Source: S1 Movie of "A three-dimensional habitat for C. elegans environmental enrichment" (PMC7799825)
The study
The authors make three-dimensional habitats for the nematode C. elegans from apple slices about 3 mm thick. Cells are removed with detergent (SDS), leaving a porous matrix of cellulose and other insoluble cell wall material. The slices are washed, sterilised in ethanol, soaked in E. coli as food and laid on agar plates. Behaviour in this habitat is compared with that on standard flat agar plates.

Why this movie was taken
It is part of the basic description of the habitat and shows a worm in the scaffold. Worms in the study are wild-type N2; the usual food is E. coli OP50-GFP. The movie is a single greyscale panel with no visible labels; no colour marker is shown. The scaffold is opaque and similar in colour to the worm, so animals more than about 1 mm deep cannot be seen. Worm stage, imaging method, frame interval, scale and whether the stage or focus was moved during filming are not stated. The dark round objects are not identified.

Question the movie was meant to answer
How does a worm move in the three-dimensional scaffold, and what is its body posture as it does so?

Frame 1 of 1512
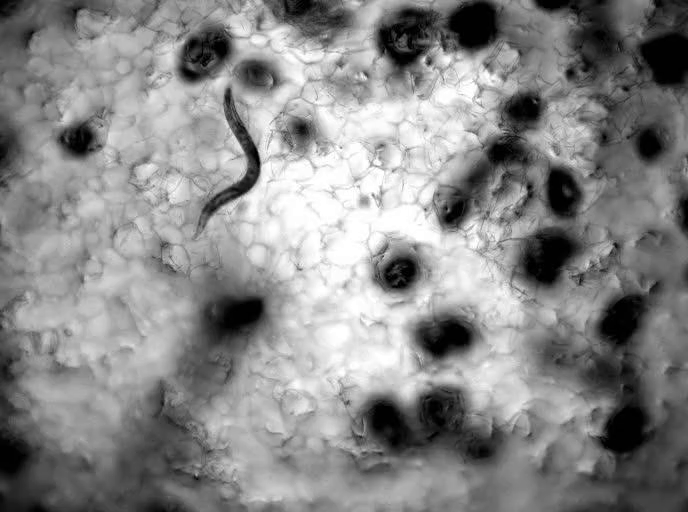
A single C. elegans lies in an apple scaffold whose living cells are gone, leaving a honeycomb of cellulose walls with bacteria supplied as food. The worm moves by bending: four strips of body-wall muscle pull against a pressurised, elastic body. Cholinergic motor neurons contract one side while GABAergic neurons relax the opposite side, and stretch feedback helps pass each bend along the body. On agar, a thin water film holds the worm on its side, so its dorsoventral bends stay in one plane. The scaffold instead offers walls to push against and openings to enter, so the movie tests whether this same wave serves in a space with depth.

At this moment the worm holds a shallow S, with one broad bend at midbody and a gentler opposite curve toward one tapered, pale end. That end is probably the head, because clear tissue there gives way to the darker, gut-filled trunk. The other end, darker almost to its point and lying beside two of the unidentified dark bodies, is probably the tail. Nearly the whole body is sharp alongside the neighbouring walls, so it lies roughly in one plane, probably at or near the surface, and spans several emptied cells rather than fitting inside one. The posture suits crawling, but one frame cannot show whether it is moving, or in which direction.

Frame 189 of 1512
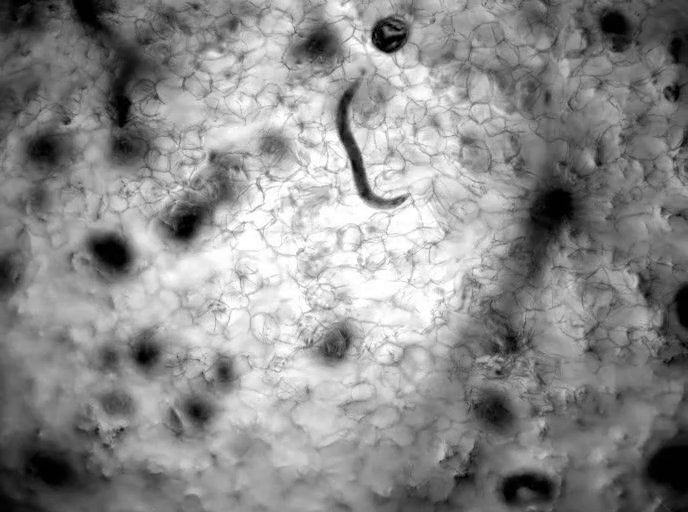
The worm crawls forward by about one and a half body lengths and then turns sharply, driven by bends that pass backward along its body. The leading end swings from side to side several times as it goes. The bends it leaves stay almost fixed beside the same walls while the trunk slides through them and they become rear bends, so the body follows its own track with little slip. The field is moved to follow it, so travel is judged against the walls.

The same pale, tapered end leads throughout, which supports it being the head, although a long reversal is not fully excluded. The run slows almost to a stop, perhaps with a slight backward slip, before the turn. The head then swings round and the body folds into a U, probably because one side of the anterior muscle contracts strongly and for longer. In C. elegans such deep turns often follow a reversal (PMC4653917), but no clear reversal comes first here. The worm leaves on a new heading, and the deep bend now lies near its trailing end.

The leading tip is fainter than the sharp midbody, so it may be dipping out of the focal plane, perhaps probing an opening. Most of the body still bends roughly in one plane.

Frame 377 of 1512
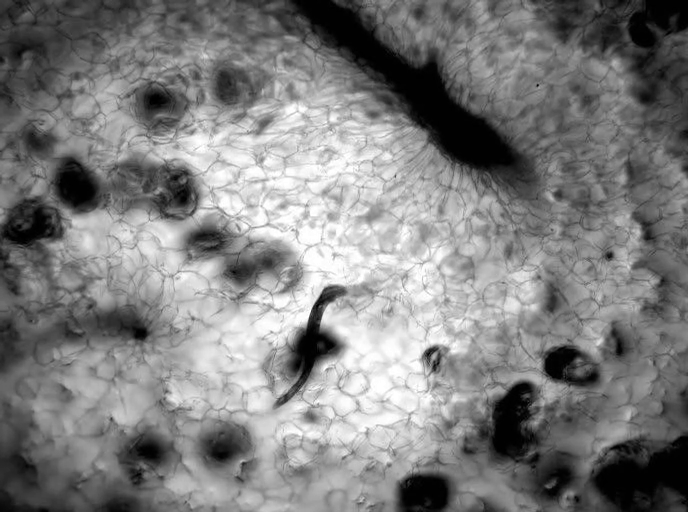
The worm makes a forward run of more than two body lengths, judged against the walls as the field is moved to follow it, with an early pause to probe. The deep bend from the turn first relaxes as the trailing end follows along the body's path. The tail then almost stops while the head reaches to the edge of a blurred dark body, sweeps along it and swings back past it, probably as opposing neck muscles alternate. Shallow S-bends then carry the animal on, as expected when the forward motor circuit passes alternating dorsal and ventral contractions backward. Many successive wall edges probably resist sideways slip. Progress is quickest just after the pause. It is slower at a second dark body, where the head slides along one edge, swings to the opposite edge and then emerges beyond. Its outline there is sharp, so the worm probably lies above that body.

Now the front bends sharply aside while the slender rear keeps advancing. The front tip blurs and the visible body looks shorter, suggesting that the head is angling in depth, perhaps into an opening. Earlier tip faintness may partly have been the naturally clear pharyngeal region, since intestinal granules darken the midbody.

Elongated cells radiate from a dark strand nearby, probably a former vascular bundle or gas-filled channel.

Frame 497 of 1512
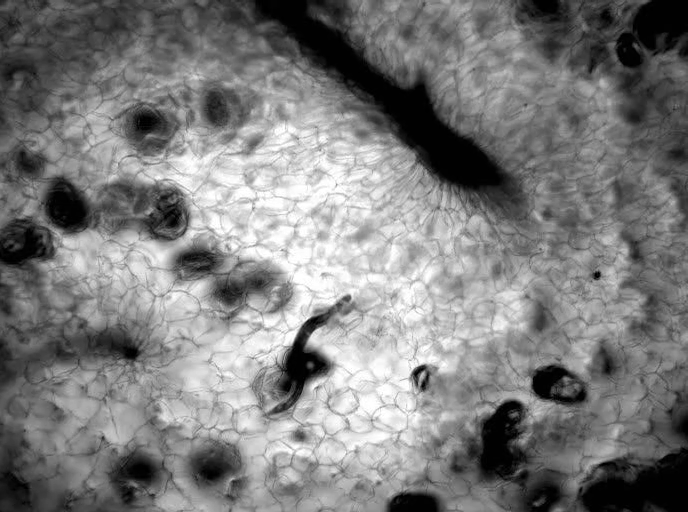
The worm has largely stopped advancing and is exploring with its head. Judged against the dark body it lies across, its tail shuttles back and forth by only about a tenth of a body length. The front first opens and reaches out, then hooks over tightly, and finally opens again to point obliquely away from the dark body. Head and neck muscles receive finer motor control than the trunk, so the front can probably sample wall edges, bacteria or openings while the rear stays anchored. It could instead be meeting resistance; the frames cannot tell these apart.

The tail slips back slightly at least twice while the head hooks, drawing in between, and it ends more curled, so the body is tucked into a tighter S.

The focus is shifted and restored partway through, yet afterwards the head stays blurred while the walls around it are sharp. Late on, the tip comes into sharp view although the focus has not changed. The head was therefore probably tilted out of the plane and then returned to it, which fits probing in depth; entry into an opening is still not shown. The translucent pharynx may add to the faintness. The dark body now has a bright centre, suggesting a trapped gas bubble that refracts light.

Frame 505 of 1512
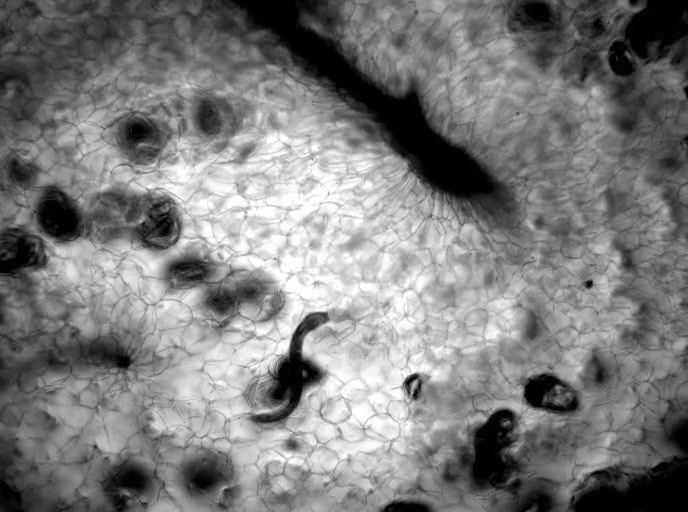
The worm breaks off its probing and probably begins a short reversal. The clear front tip fades almost at once, so the head has swung or tilted out of focus. Next the front, which had been nearly straight, curves over into a hook, and the rear pushes out past the dark body, tail first. Measured against that body, a roughly 10–20% longer stretch of worm now lies on the tail side, while the darker gut-filled part of the front has drawn back toward it. Bending in place would not readily shift that much body across a fixed landmark.

In C. elegans, touch or chemical cues to the head can act through command interneurons such as AVA to drive the backward-moving motor neurons, sending bends from tail to head. Contact with a wall is one possible trigger here, but a spontaneous reversal is equally plausible. The rear bend deepens as it moves into new ground, leaving a fuller S that still lies mostly in one plane. This reading depends on the pale end being the head.

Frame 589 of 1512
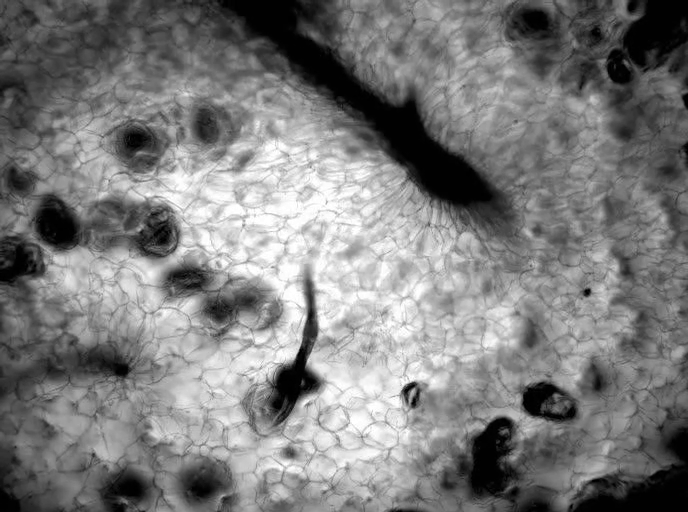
The worm first keeps backing up, then ends its reversal and sets off forward again, head first, with its front apparently leaving the focal plane. At first the stretch of worm on the tail side of the dark body keeps growing, by about another tenth of a body length, as the rear bend deepens and the head holds its hook. The tail then draws in toward the dark body as the front reaches out beyond it on the other side, which fits the body advancing past a landmark. This supports the pale, leading end being the head.

The head first unhooks, then curls to the opposite side, then straightens, as expected when opposing head and neck muscles alternate. The forward motor circuit, with command neurons such as AVB, has probably regained control from the reversal circuit.

The front blurs while nearby walls stay sharp, so this time defocus alone is unlikely and the head is probably tilting up or down in depth. The shallower body curve may be real straightening, or bending partly along the viewing axis. Entry into an opening is possible but not shown.

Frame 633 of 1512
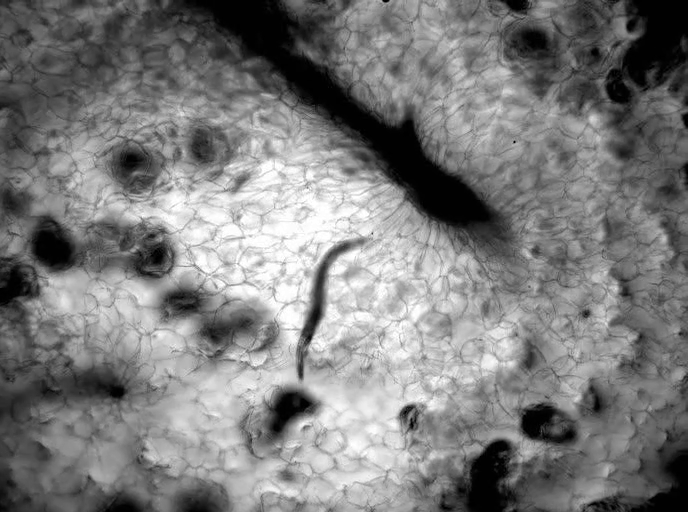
The worm commits to forward locomotion, advancing by about 40% of a body length and drawing its tail completely clear of the dark body. The head turns toward the vascular-like strand and the trunk follows. From midway on, the front bend stays almost fixed relative to the scaffold while the body slides through it, so the bend ends up farther back along the animal. This is what a head-to-tail wave with little slip should produce, probably as B-type motor neurons relay each bend through local stretch sensing while the walls resist sideways motion.

The front had been blurred but becomes clearer before the focus is reset, so the head probably tilted in depth and then came back nearer the focal plane, rather than staying in an opening. After the reset nearly the whole worm is sharp while the dark body blurs, so the animal probably now lies at a slightly different depth, though whether higher or lower is unclear. Its shallow S suggests that small bends suffice here.

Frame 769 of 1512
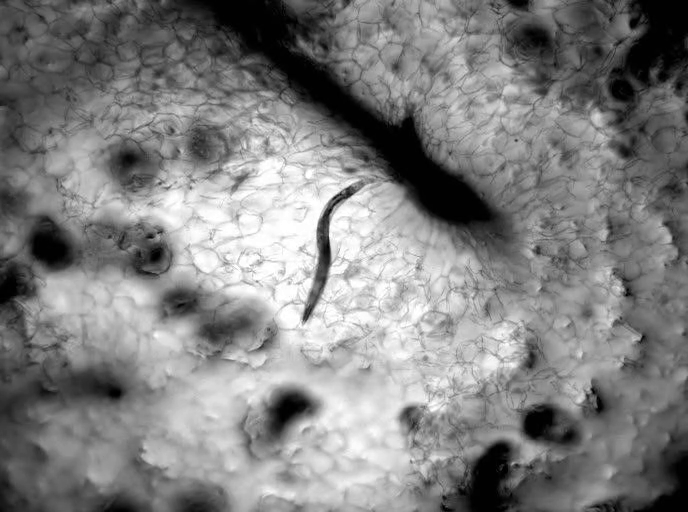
The worm keeps crawling forward, running through roughly one full undulation while advancing about 40% of a body length. Its head bends toward one side, crosses to the other and returns, as opposing neck muscles alternate. The bend from the opposite head swing then appears farther back and flattens as a new front bend forms, probably because B-type motor neurons hand the curvature down the body. The tail advances slowly at first and fastest at the end, so much of the early change is head steering rather than travel.

The front stays sharp, with a pale tip and internal detail that fit a pharynx leading a darker gut, further supporting this end as the head. After an early refocus, the tail and walls around it blur; as the tail advances among sharp walls, it too sharpens. The body therefore probably sloped in depth, with its rear following the front along uneven scaffold. The bends still look largely planar, and the head now reaches the elongated cells beside the strand.

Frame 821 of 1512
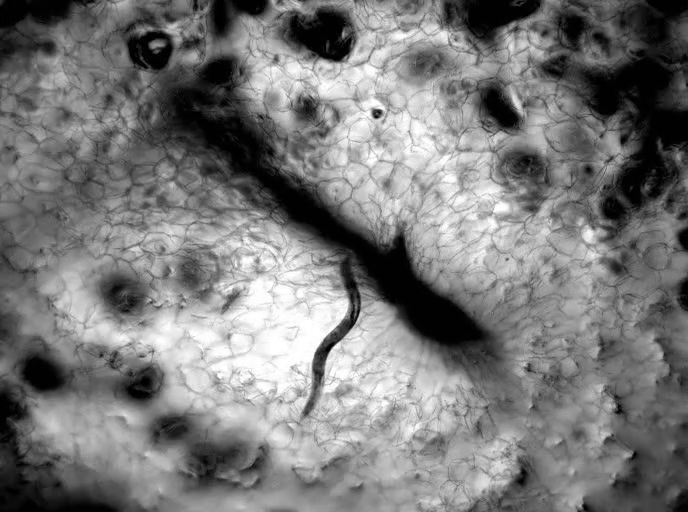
The worm steers away from the strand and keeps crawling forward. Its head first reaches the strand's margin almost straight, while the tail barely moves against the scaffold. The neck then bends, swinging the head roughly parallel to the strand and slightly away from it, probably as muscle on one side outpulls its opponent. The tail advances most quickly just after this turn, then more slowly, gaining only about 15% of a body length overall.

The new front bend forms close to where the head had been and stays nearly fixed beside the radiating cells as more of the body feeds into it. With the opposite bend behind, this makes a fuller S, again fitting a wave passed backward with little slip.

Contact with stiffer tissue or a gas-filled edge may have deflected the head, but an ordinary steering swing would look similar. By the end the head has partly straightened and lies beside the strand, with no sign of entering it. The bends still look mostly planar.

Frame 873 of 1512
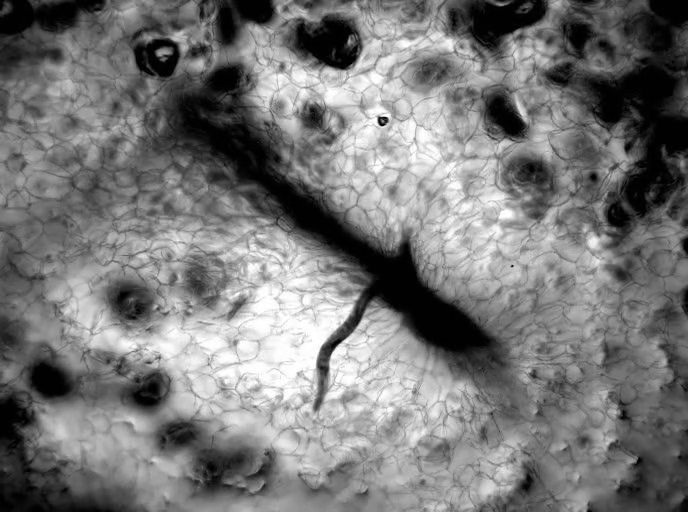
The worm turns back to the strand and pushes its front into or across it, so the head is no longer visible. The head swings over quickly at the start, probably as the opposing neck muscles take over from those that had steered it away. This weakens my idea that the strand's edge had deflected it.

About a fifth of the body is now lost against the strand, while the tail has advanced only about 10% of a body length, mostly early, before nearly stalling. Forward crawling and the head swing together probably account for the hidden length. The front bend opens out and the neck begins to curve the other way, while the rear bend stays almost fixed beside the same walls, so the body again slips little.

Near the margin the neck stays fairly sharp. The head could be entering a channel or passing over or under the strand; dark against dark, these look alike. The slowdown may be resistance or a pause to probe.

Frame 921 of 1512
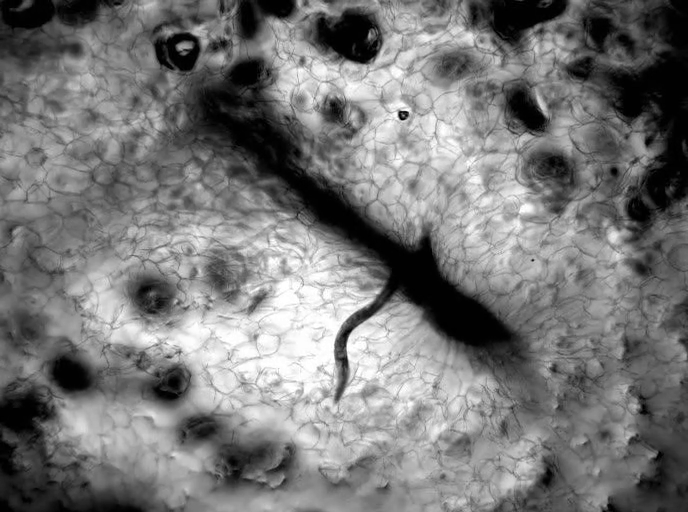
The worm has nearly stopped advancing, with its head still hidden at the strand, while its trunk keeps making small bending adjustments. The tail gains only a few hundredths of a body length against the scaffold, and the neck meets the strand at almost the same place throughout. The rear bend gradually becomes rounder and slightly deeper, and the tail takes on a gentle opposite curve. Its body-wall muscles are therefore still changing shape, with little of that bending producing travel.

The front may be meeting resistance inside or against the strand, so that the trunk buckles slightly behind it. The forward circuit may equally have slowed while the hidden head probes or feeds; *C. elegans* often slows on bacteria. The head never appears beyond the strand, so a quick crossing is not supported, but the strand is wide enough here to conceal it whether above, below or inside. The visible trunk stays fairly sharp along its length, so its bends still look mostly planar.

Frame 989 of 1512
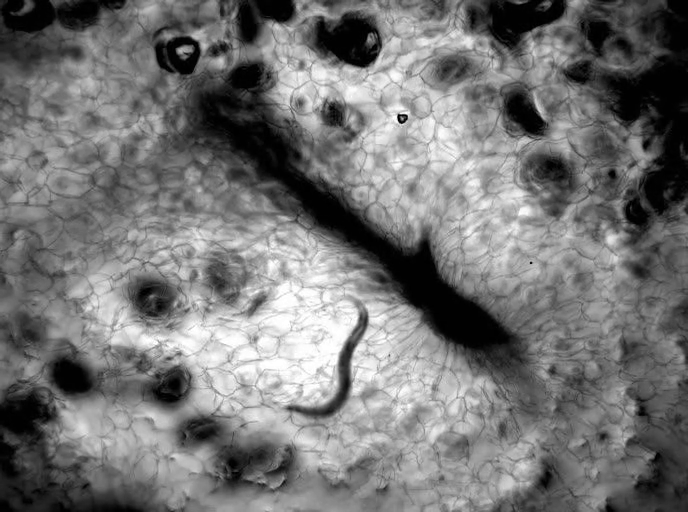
The worm reverses out of the strand, tail first, and then begins to reorient. It first holds almost still, then its neck sweeps sideways along the strand's margin and the pale head slides free. The tail backs up by about 30% of a body length, fastest as the head emerges, and then stops. The former midbody bend ends up nearer the head, while a new opposite bend deepens behind it. This tail-to-head order is expected when A-type motor neurons drive backward crawling, probably under AVA control.

Unproductive pushing or a cue at the hidden head could have triggered the retreat, but it could also be spontaneous. The neck's sideways sweep weakens my suggestion that the front lay in a tight channel; it more likely passed over, under or along loose material.

With the tail now stationary, the head hooks to the opposite side, as opposing neck muscles take over. Its faint tip may also be tilting in depth, while the trunk's bends remain mostly planar.

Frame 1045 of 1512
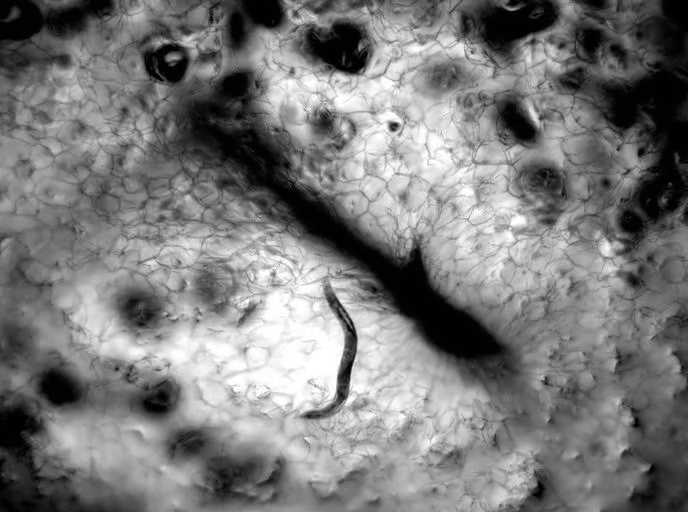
The worm resumes forward crawling along the strand's margin, then slows as its head reaches fine wall strands there. The head first opens from its hook, as neck muscles on the opposite side probably relax. Its tip moves forward by about a sixth of a body length, including this straightening, while the tail follows by a similar amount; most of this comes early, and only small gains follow. The front bend stays nearly fixed against the scaffold as the body feeds through it, so it now lies nearer midbody. That fits another backward-passing wave with little slip, probably with B-type motor neurons back in control.

The refocus sharpens nearly the whole worm and reveals paler internal structure in the front, consistent with pharynx and anterior gut. The head's earlier fading was therefore probably largely focus, weakening my suggestion that it tilted out of the plane. The late slowing could be resistance or a pause to probe or feed. The body holds a shallow, mostly planar S, with no sign of entering the strand.

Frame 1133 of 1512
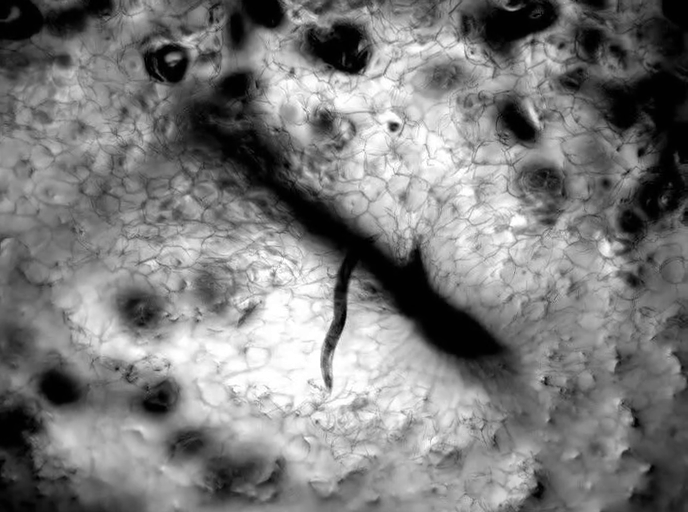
The worm steers back to the strand and crawls across it until the tip of its head shows at the far margin. The head swings over first, with the tail nearly still, as neck muscles on the opposite side probably take over. It reaches the margin, swings partly back along it and then disappears at the strand. The tail leaves its old bend, fastest just after the first swing, and covers about 30% of a body length in all. Late on, the tip appears beyond the strand, leaving less than a fifth of the body hidden. The tip then slides sideways along the far margin as the neck shifts the same way on the near side. Such free sideways movement argues against a tight tunnel, so the worm probably passes above or below the strand, or through loose material.

Midway the trunk looks almost straight, yet the tail still advances by about a tenth of a body length; a shallow S then returns. A truly straight worm should gain little thrust from undulation, so it may have rolled, turning its dorsoventral bends toward the viewing axis. Very shallow waves or gliding through relaxing curves are alternatives. This makes my repeated "mostly planar" reading less secure here. The earlier slowing now looks more like a pause before steering than a lasting obstruction.

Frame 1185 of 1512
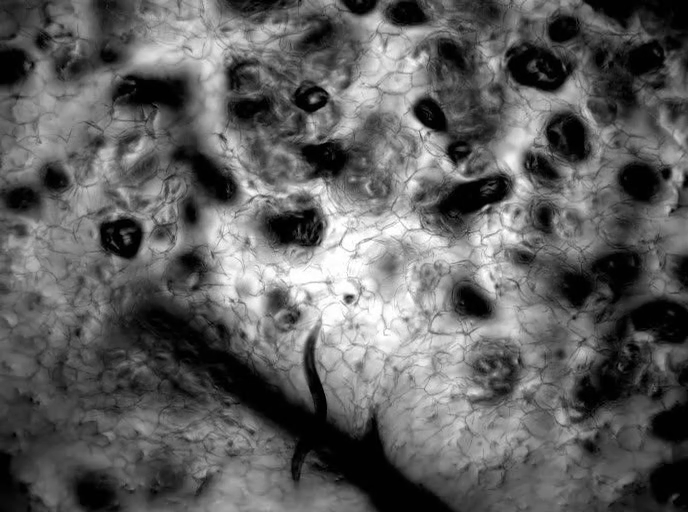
The worm carries its front across the strand and keeps crawling forward on the other side. Its head, already showing at the far margin, extends quickly, then progress slows while it bends to one side, and both head and tail speed up again as the head swings back. Overall the tail advances by roughly 45% of a body length; about half the worm now lies beyond the strand, with a short middle section hidden and the tail still behind.

A bend beside the near margin stays almost fixed as the body feeds through it, while a new opposite bend forms in front. The forward circuit is probably passing each head swing backward while the scaffold limits slip, so the trunk follows the head's path across.

The strand is therefore not a lasting barrier, and the earlier retreat was probably a choice or poor contact rather than impassable tissue. Body on both sides is fairly sharp, so any change in depth is small. Whether it passed over, under or through remains hidden. The clear S-curve has returned, so the nearly straight advance was brief.

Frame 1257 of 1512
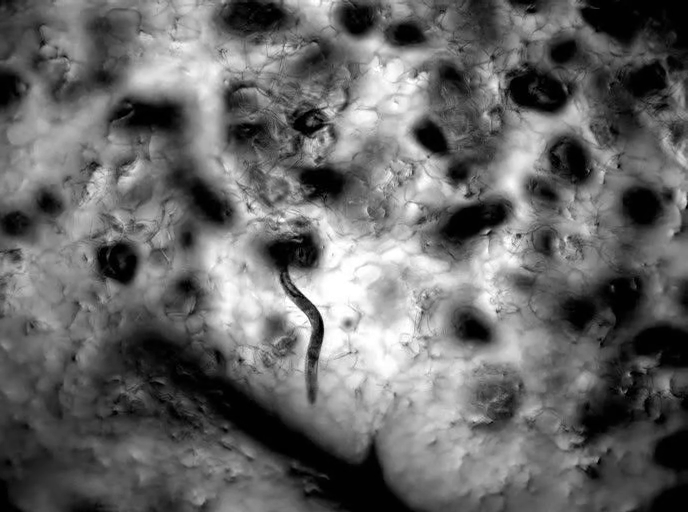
The worm completes its crossing of the strand and crawls on to the dark, probably gas-filled body beyond it. Its tail advances by about 60% of a body length, fastest as it passes behind the strand, then more slowly, with some recovery at the end. Near the fast phase the head hooks sharply to one side and then opens toward the dark body, as opposing neck muscles probably alternate. The bend this leaves stays almost fixed against the scaffold while the trunk feeds through it, ending near midbody with an opposite curve in front, so the backward-passing wave again slips little.

As focus shifts, the whole worm and loose surface-like texture sharpen while many cell walls blur. The animal therefore probably travels along an exposed face of the scaffold, and crossing over or under the strand now seems likelier than tunnelling through it. Its tip now meets the dark body's edge and is hard to separate from it, so contact is possible but entry is not shown.

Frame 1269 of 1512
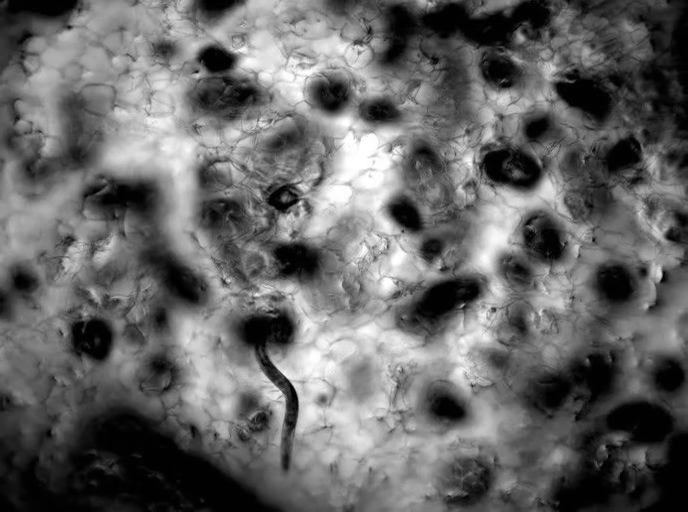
The worm keeps easing forward onto the dark, probably gas-filled body, so its tip now passes from view there. Against neighbouring scaffold landmarks the tail advances by just under 10% of a body length, while the neck meets the dark body at nearly the same place and the visible worm shortens by a similar amount. The head has therefore probably moved over, under or into the dark body, although slight compression of the front, or a tilt in depth, could account for some of this.

The S-shape barely changes, and its midbody bend stays almost fixed as the rear feeds toward it. This is a small part of a wave, with little slip, and no new steering bend is visible.

The field is moved and refocused onto a layer where many cell walls sharpen while the worm loses internal detail. This modestly supports the worm lying at a different depth from those cells, probably on an exposed face.

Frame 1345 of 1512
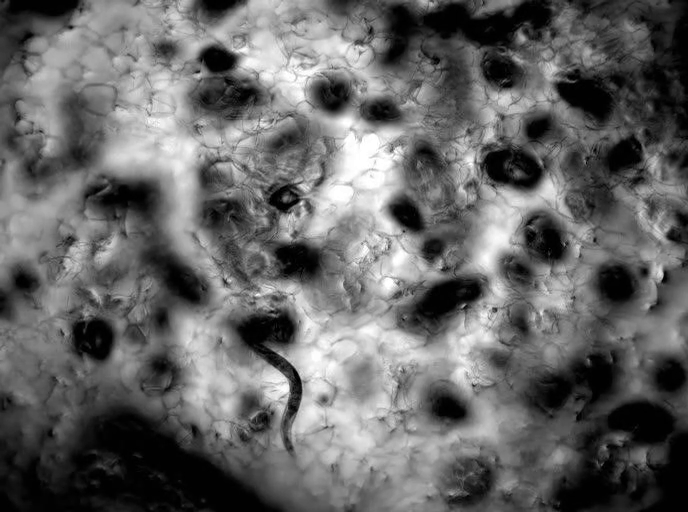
The worm has almost stopped travelling and reshapes its body behind a head that stays hidden at the dark body. Its neck first swings sideways along that body's margin while the midbody bend deepens and the rear develops an opposite curve, giving a fuller S. Meanwhile the tail hardly advances. The neck then swings partly back as the tail kicks sideways, perhaps with a slight backward slip. Finally the neck swings out again and the tail draws in, ending less than 10% of a body length ahead, some of this due to bending rather than travel.

The midbody bend shifts slightly headward against the scaffold instead of staying fixed, so the usual low-slip wave is interrupted here. The front may be meeting resistance, so that trunk muscle contractions bend the body instead of driving it forward. Equally, the worm may be pausing to probe or feed, with its forward drive weak or briefly competing with reversal. The neck's sideways freedom argues against a tight tunnel at the margin, but the head may lie over, under or inside.

